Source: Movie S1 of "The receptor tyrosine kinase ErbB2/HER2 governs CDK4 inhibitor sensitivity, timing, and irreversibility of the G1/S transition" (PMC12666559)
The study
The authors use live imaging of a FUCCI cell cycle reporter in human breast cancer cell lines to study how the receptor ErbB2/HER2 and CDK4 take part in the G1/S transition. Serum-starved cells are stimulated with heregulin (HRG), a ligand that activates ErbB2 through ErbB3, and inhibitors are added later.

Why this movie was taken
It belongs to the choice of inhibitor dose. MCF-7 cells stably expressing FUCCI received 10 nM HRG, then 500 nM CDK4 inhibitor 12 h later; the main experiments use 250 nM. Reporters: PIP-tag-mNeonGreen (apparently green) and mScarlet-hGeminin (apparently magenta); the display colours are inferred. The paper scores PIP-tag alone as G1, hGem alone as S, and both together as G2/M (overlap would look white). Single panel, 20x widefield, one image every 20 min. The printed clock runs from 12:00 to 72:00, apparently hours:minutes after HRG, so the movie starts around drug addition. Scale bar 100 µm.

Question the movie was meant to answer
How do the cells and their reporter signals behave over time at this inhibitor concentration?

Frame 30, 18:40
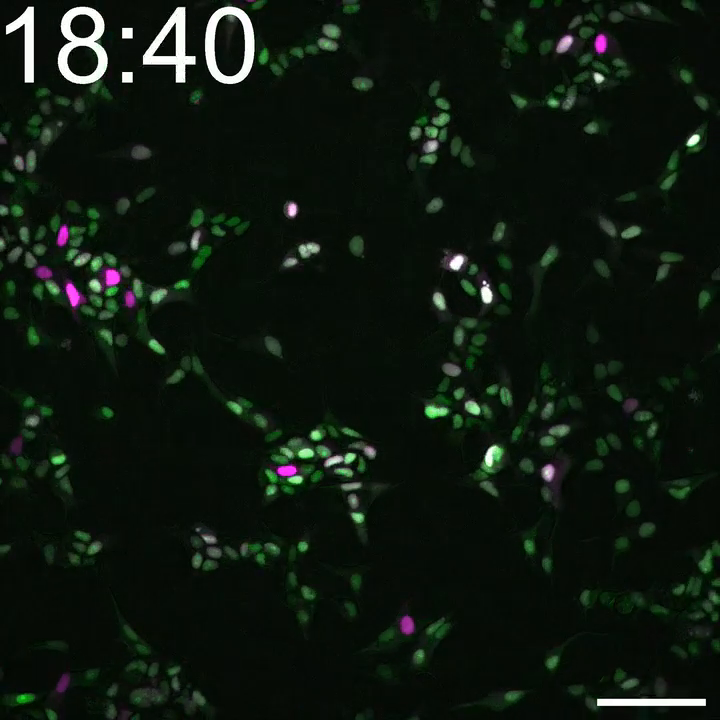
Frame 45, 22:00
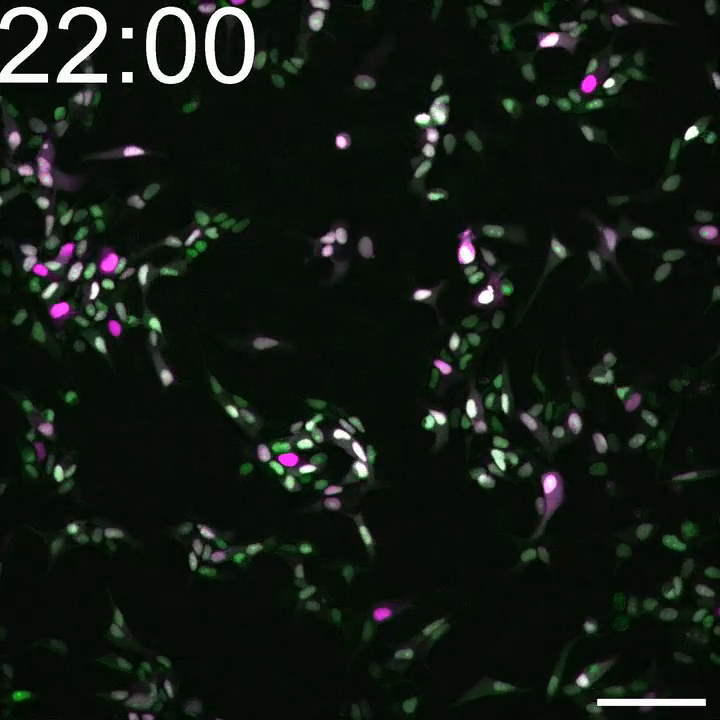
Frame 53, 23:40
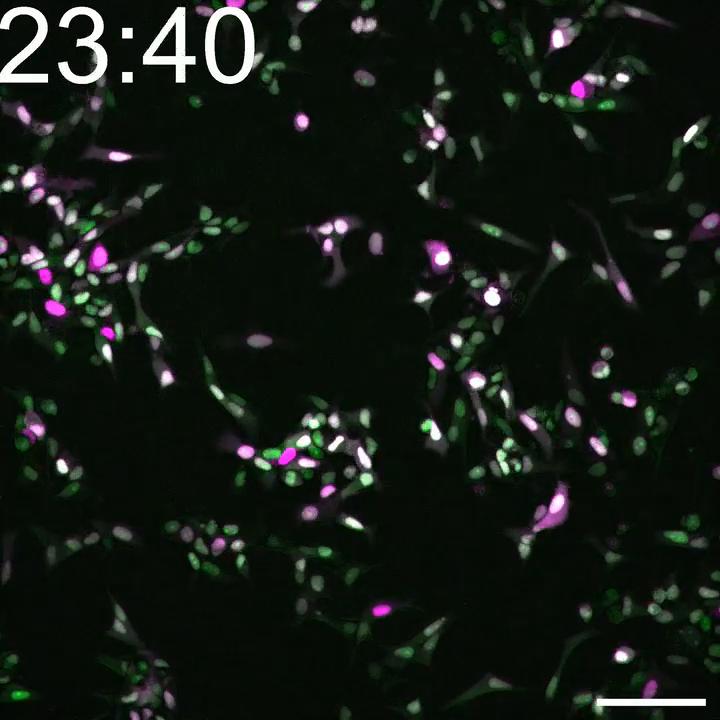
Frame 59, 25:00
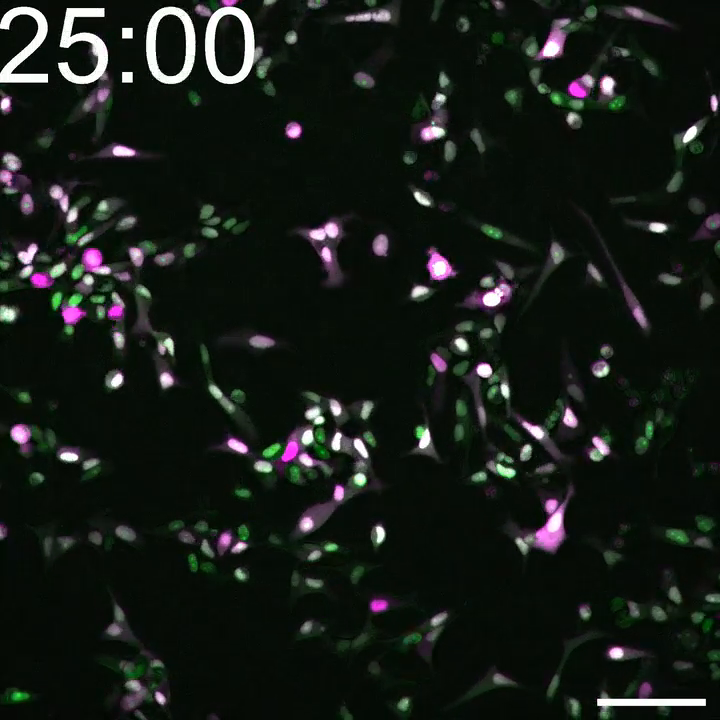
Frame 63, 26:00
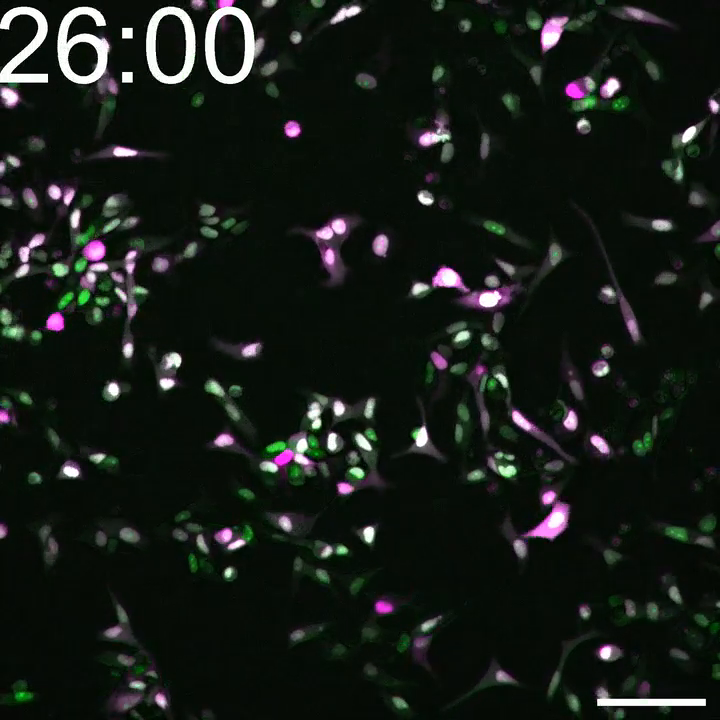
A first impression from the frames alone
Population-wide rise and reversal of Geminin while PIP-tag persists, without a visible S phase or division. Seen: nuclei go from PIP-tag-only (12:00) to about nine in ten double-positive (22:00-26:00), then return to PIP-tag dominance by 34:20-38:40. Most show no PIP-tag-negative stage and no daughters. Geminin-only neighbours stay bright during the fall, which argues against display scaling. Known: in other cells lacking CDK4/6 activity, APC/C-Cdh1 can be inactivated reversibly before Rb (PMC7576148). Inference: heregulin-stimulated cells may switch Cdh1 off, stall before origin firing, then switch it on again. The paper's rule would score this as a G2/M wave. The alternative is a transient rise in reporter expression, since the brightest cells seem to gain in both signals.

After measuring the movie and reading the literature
Cells start, then undo, cell-cycle entry together
In one movie of breast cancer cells given a toxic dose of a CDK4 inhibitor, most nuclei build up a protein reporter that normally marks DNA replication, yet keep the reporter that replication destroys, and several hours later many of them lose the first reporter again with no division seen.

Heregulin drives starved MCF-7 cells into S phase at about 19 h. In this two-colour reporter the order is strict: PIP-tag, destroyed during replication, collapses as hGem, protected once APC/C-Cdh1 switches off, begins to climb. The authors' untreated cell shows this.

What could not be tested comes first. The movie has no DNA, EdU, phospho-Rb or Cdh1 readout and no 500 nM vehicle arm. My automatic division detector failed its controls, so absence of division rests on image strips and counts.

Movie S1, with 500 nM CDK4 inhibitor at 12 h, breaks the usual order. Double-positive nuclei go from 6% to 87%, with half-rise at 19.0 h, the untreated G1/S time. Of 36 tracked PIP-only nuclei, 35 became double-positive and none lost PIP; hGem rose 7.1-fold. The reporter can show S phase, because a few hGem-only, PIP-low nuclei are present. The wave then falls, half gone by 31.3 h. Of 24 double-positive nuclei followed from 24 to 36 h, 79% became PIP-dominant. In 53 falling tracks the median drop took 3.3 h. By eye about 29 were clearly one flat intact nucleus, about 9 were rounded and about 15 unclear, with no clear daughters.

Some measurements count against a simple story. Thirteen abrupt falls remain unexplained, and a few rounded cells could be slipping through mitosis. Total object counts rise from 231 to 267, though larger green nuclei do not clearly increase. Summed green grows 1.55-fold, so higher expression contributes. Both reporters share one reading frame, however, and the hGem/PIP ratio still rises 4.6-fold.

The best reading, about 55% likely, is that hGem degradation is switched off on schedule, replication does not follow, and degradation returns. Cdh1 as the switch is inference. A true S or G2 state with PIP destruction blocked is not excluded. Movie S2, with 50 nM abemaciclib, shows no wave (1.4-fold, n=17), but it is sparse and scaled differently; the effect may belong to this compound.

At 250 nM the paper's figures show related but weaker signs: 'G2M' above 'S' at 32 h and a G2M peak before S; the WT bars in Fig. 5P show no large wave. The passages I read cite Movie S1 only for death.

The principle is known: under palbociclib, Cdh1 inactivation precedes Rb inactivation and stays reversible (PMC7576148). What is left as new is the extent, synchrony and unprompted fall, in one movie at a toxic dose. The practical warning, if the reading holds, is that double-positive cells under this drug need not be in G2/M. EdU with DNA content at 20, 26 and 34 h would decide.

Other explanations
1. Expression pulse from the shared promoter as main cause (17%). For: summed green 7.8 to 12.1; r=0.75. Against: the single-cell hGem/PIP ratio rises 4.6-fold (n=40) and falls again. From the later decline of green I estimate about twofold synthesis; this is rough because cells die.
2. True S or G2 state with PIP-tag destruction blocked, or partial PIP loss masked by more synthesis (15%). For: median area 199 to 279 px; DNA not measured. Against: PIP-low hGem-only cells in the same field. It would also need a second switch, as in PMC10338338.
3. Mitosis or slippage causes most of the falls (8%). For: about 9 of 53 rounded cells, 13 abrupt falls, some lobed nuclei. Against: about 29 of 53 flat intact nuclei, 3.3 h median fall, no rise in larger green objects, though death could hide new cells.
4. General proteasome or ubiquitin block (3%). Against: hGem-only cells stay PIP-low.
5. Scaling, bleed-through or coloured drug (2%). Against: flat background, changing ratio, nuclear localisation, asynchronous single cells.

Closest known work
Nearest: PMC7576148 (opened). In MCF-10A and BJ-5ta under palbociclib, APC/C-Cdh1 goes off about 4 h before Rb phosphorylation, S phase is delayed, and Cdh1 can be switched back on by CDK1/2 inhibition, stress or mitogen withdrawal. Same: an APC/C degron reporter rises before S phase and can fall again. Differs: MCF-7 with heregulin, another inhibitor at a toxic dose, about 87% double-positive at once, fall with no second treatment. What is left as new is only that extent, synchrony and unprompted fall, in one movie.
PMC10338338 (opened): up to 15% of cells past APC/C inactivation reactivate APC/C without mitosis and end 4N. Same: non-mitotic return. Differs: those cells had passed into S/G2; here no PIP-negative stage was seen in 36 tracks.
PMC9546874 and PMC5983510 (search openings only): reversal of cell-cycle entry before high CDK2 activity; a model of reversible quiescence exit.

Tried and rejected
Automatic division detection: failed as a test (5 of 53 against 10 of 81 in controls; 0 of 13 abrupt falls flagged), so it is not counted as evidence. My earlier statement that none of 69 falls took 1 h or less came from filtered double-positive tracks; a wider search found 13 falls of 2 h or less. Display scaling and background drift (rejected). Bleed-through (rejected: the ratio changes). Missed PIP loss: 7 candidates in 1032 tracks, none at 20-28 h. Nucleolar PIP spots fade in the rise and return with the fall (68%, 37-39%, 67% of nuclei at 12, 20-22, 34 h); focus, shape and saturation could contribute, so nothing is built on it. First segmentation gave no output, repeated in a check. A search for CDK4 Inhibitor V selectivity gave nothing usable.

